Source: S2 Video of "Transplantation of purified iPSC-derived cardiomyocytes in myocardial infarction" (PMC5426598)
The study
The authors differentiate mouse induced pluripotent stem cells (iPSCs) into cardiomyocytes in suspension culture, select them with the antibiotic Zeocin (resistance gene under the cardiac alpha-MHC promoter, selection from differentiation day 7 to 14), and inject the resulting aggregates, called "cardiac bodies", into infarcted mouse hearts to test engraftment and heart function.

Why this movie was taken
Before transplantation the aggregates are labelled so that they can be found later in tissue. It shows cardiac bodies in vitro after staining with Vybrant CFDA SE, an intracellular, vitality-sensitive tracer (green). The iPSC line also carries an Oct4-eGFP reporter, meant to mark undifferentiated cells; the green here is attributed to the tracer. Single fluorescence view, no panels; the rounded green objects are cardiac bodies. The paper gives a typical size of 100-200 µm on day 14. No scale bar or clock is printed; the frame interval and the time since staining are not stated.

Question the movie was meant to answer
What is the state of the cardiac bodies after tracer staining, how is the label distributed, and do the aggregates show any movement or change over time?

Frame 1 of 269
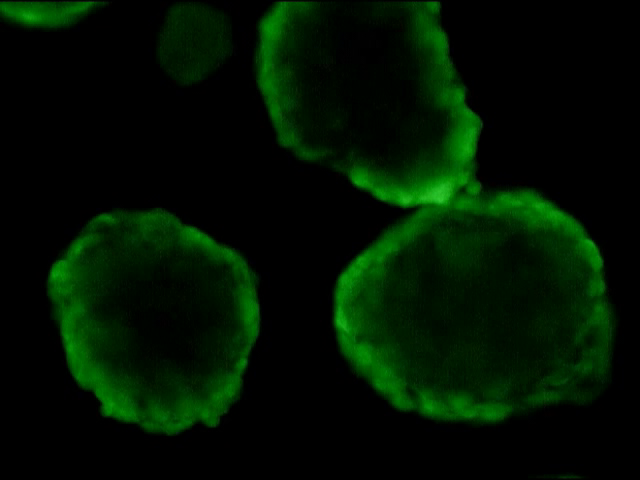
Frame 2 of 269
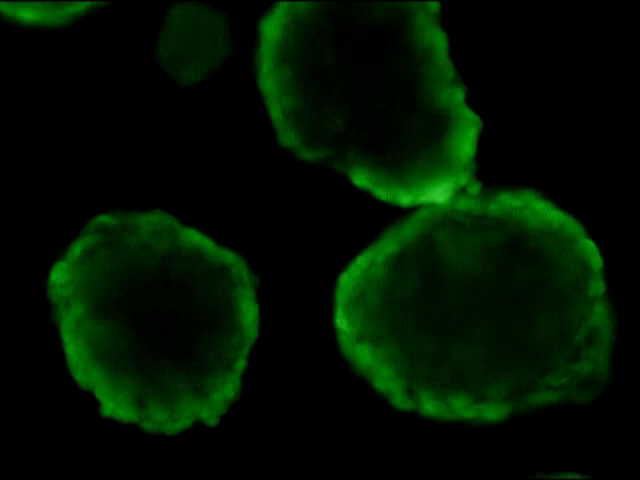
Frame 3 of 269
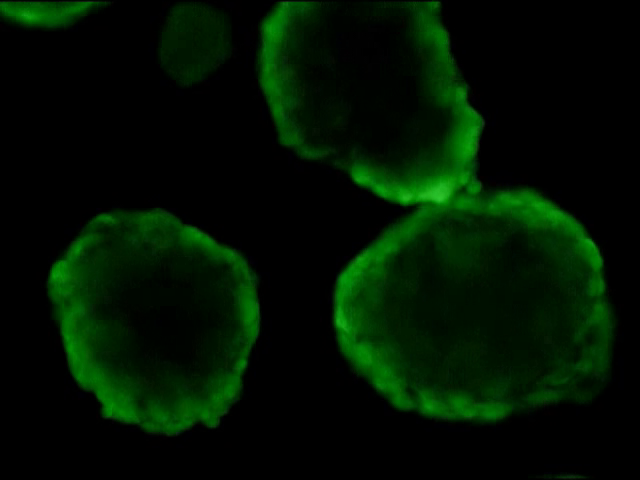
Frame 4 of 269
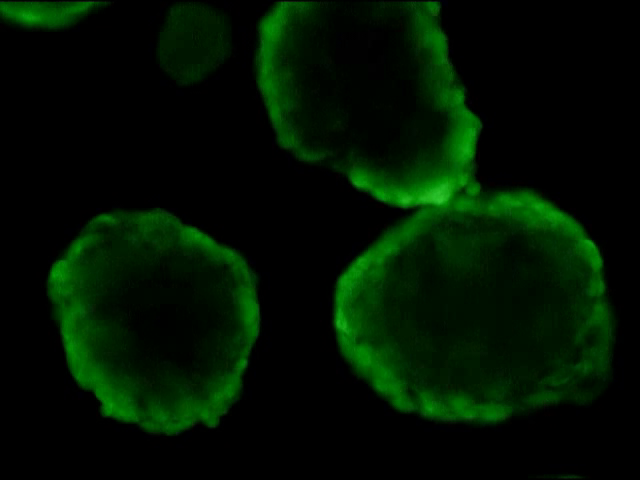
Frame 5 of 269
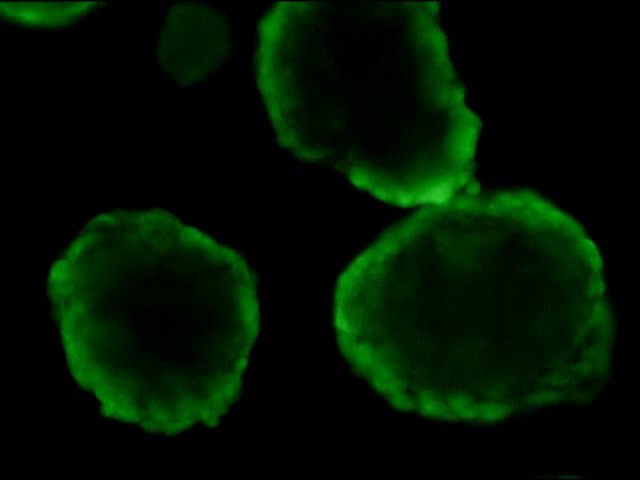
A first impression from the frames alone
Touching cardiac bodies keep different rhythms although some push crosses their contact. Frames and notes: the upper body swings about every 4.2 frames and the partner about every 14.8, to the end of the movie. The rims touch throughout, and the partner is slightly displaced when the upper body settles back in frame 4. Established: heart cells with working gap-junctional contact normally come into step. Inference: the contact transmits force but not enough current to capture the partner, and the repeated push does not visibly trigger it mechanically. This matters because cardiac bodies injected together, or beside host muscle, could keep competing rhythms for as long as contacts stay uncoupled. The interval ratio is near 3.5, so an intermittent or 7:2 relation should be tested before calling them fully independent.

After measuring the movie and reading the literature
Touching heart-cell clusters move together, beat separately
In two of two touching pairs of lab-grown mouse heart-cell clusters that could be scored, one cluster is moved by the other's beats yet neither takes over the other's rhythm; why they stay separate was not tested.

What could not be tested comes first: no calcium, voltage, pacing, interface stain or focal stack exists, so why these bodies fail to join rhythms is inference. The phase test on the main pair has only 18 partner beats and is inconclusive.

What is seen: in S2 Video the upper body beats every 4.239 frames and its touching partner every 14.806, to the end. At least 45 of 63 upper beats have no partner beat. No frames repeat. At the upper rate the partner shifts and rotates by a fraction of a pixel with very little deformation, while the isolated left body stays near noise. It is drawn toward the upper body during contraction and moves back as that relaxes, which suggests adhesion.

Some measurements cut against a simple contact story. Partner deformation at the upper rate is slightly above background. A small body and a corner body, neither visibly touching, also share motion with the upper body. Fluid, support or hidden contact may therefore carry part of the force.

The reader's own refuting test gave an awkward answer. Partner beats cluster at two phases of the upper cycle, near seven upper beats per two partner beats (R2 0.76-0.78). But the ratio is 3.493, the phase slips, shuffled intervals do nearly as well (p 0.08-0.16), and simulated independent clocks match it (p 0.11-0.59). The partner's next interval depends on upper phase by permutation (p about 0.01), weakening to 0.02-0.08 against those clocks. I give a weak nudge 12-14%.

S1 Video, the only other movie, offers one clean pair. C and D touch in projection, beat every 25.3 and 27.5 frames with phases spread over the whole cycle (R1 0.04), and C shifts at the 6 scorable D beats while a non-touching body does not. C's strain rises slightly too. A second pair there, D and E, is ambiguous: E moves and strains with D's beats, so it may be driven, and I do not count it. So capture is absent in 2 of 2 scored pairs, one before and one after staining, in different bodies.

The simplest reading is mechanical contact that is electrically immature, plausible because bodies came from shaken culture and were freshly handled, but contact age is unknown.

The paper says only that bodies keep contracting (Fig 1). The nearest opened paper, PMC8313529, shows independent spheroid pairs that synchronise under shared compression; PMC5929561 shows joined spheroids within 7 h. What remains is two measured pairs that touch, move each other and keep separate rhythms: an expected early stage, not a new phenomenon.

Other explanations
(1) Weak coupling with an intermittent 7:2 relation in the S2 pair. FOR: R2 0.78; a ratio this near has chance 0.011 if only this pair and this order count, 0.017 for orders up to 3, 0.10 over all bodies; next partner interval depends on upper phase (permutation p 0.07 with first timing; 0.011-0.015 with deformation timing; other bodies 0.67-0.85); negative interval autocorrelation -0.50, which timing noise also gives. AGAINST: interval-shuffle p 0.16, 0.14, 0.08 with 90% power for a true lock; simulated independent clocks give R2 p 0.59, 0.11 and 0.32 and phase-dependence p 0.08, 0.02 and 0.06 (clock plus noise, renewal, mixed); slow slip; the non-touching left body also clusters near 13:4 (R4 0.65). Probability 0.14. 
(2) Overlap in projection, with motion passed by fluid or support. FOR: no focal stack; motion linked to the small and corner bodies that do not visibly touch. AGAINST: the left body across a wider gap does not move; pull-then-push at the contact. Probability 0.12; the rhythms would still be separate. 
(3) Artefact (loop, aliasing, dropped frames): 0.02; several steady, different rates share the same frames. 
(4) Insulating non-muscle or dead surface layer: a possible cause of poor coupling, not testable; rims are bright with the vitality dye.

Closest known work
Nearest, PMC8313529 (opened): pairs of human iPSC cardiac spheroids about 0.5 mm apart beat independently uncompressed (0.86 and 1.54 Hz) and synchronise at once when a shared spring-loaded plate couples them mechanically; its introduction says touching heart cells synchronise within dozens of minutes. Same: spheroid pairs, separate rates, mechanical link. What is left as new: mouse bodies that touch in projection, move at each other's beats, and still do not capture one another, in 2 pairs. 
PMC5929561 (opened): contacting cardiac spheroids become an electrical syncytium within 7 h; no unsynchronised early stage in the passages read. 
PMC12740972 (opened): review of myocyte pairs; above a critical junctional resistance impulses fail to cross. 
PMC5797104 (not opened; abstract): theory of mechanically driven cardiomyocytes, with free-running, entrained and bursting regimes. 
Recalled only, not found by search: 1979-80 work on paired embryonic heart-cell aggregates passing from independent to synchronous beating. A lead, not evidence.

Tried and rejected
Loop or repeated frames: none. Aliased upper rate: implausible from contraction width. Timing bias from passive motion: deformation-only timing gives the same clustering. Partner's beat shifting upper timing: no overall effect (p 0.75), but 2 of 63 upper beats, at 23.3 and 57.2, are 0.48 and 0.37 frame early, 1.3 and about 5 frames after partner beats at 22.0 and 51.9; left unexplained. Frequency maps leaked between neighbouring rates and were replaced by joint fits. Permutation p for phase-dependent intervals is too lenient because timing error enters both variables; simulated clocks used as well. Partner timing residual (0.18 frame) does not separate a regulated rhythm from a random walk (95% 0.13-0.43). C-D locking absent. Left body at the partner's frequency: 1.85% of variance, just over the null maximum 1.75%, though that fit had more terms. Hz and micrometre scale of the contact not recoverable.

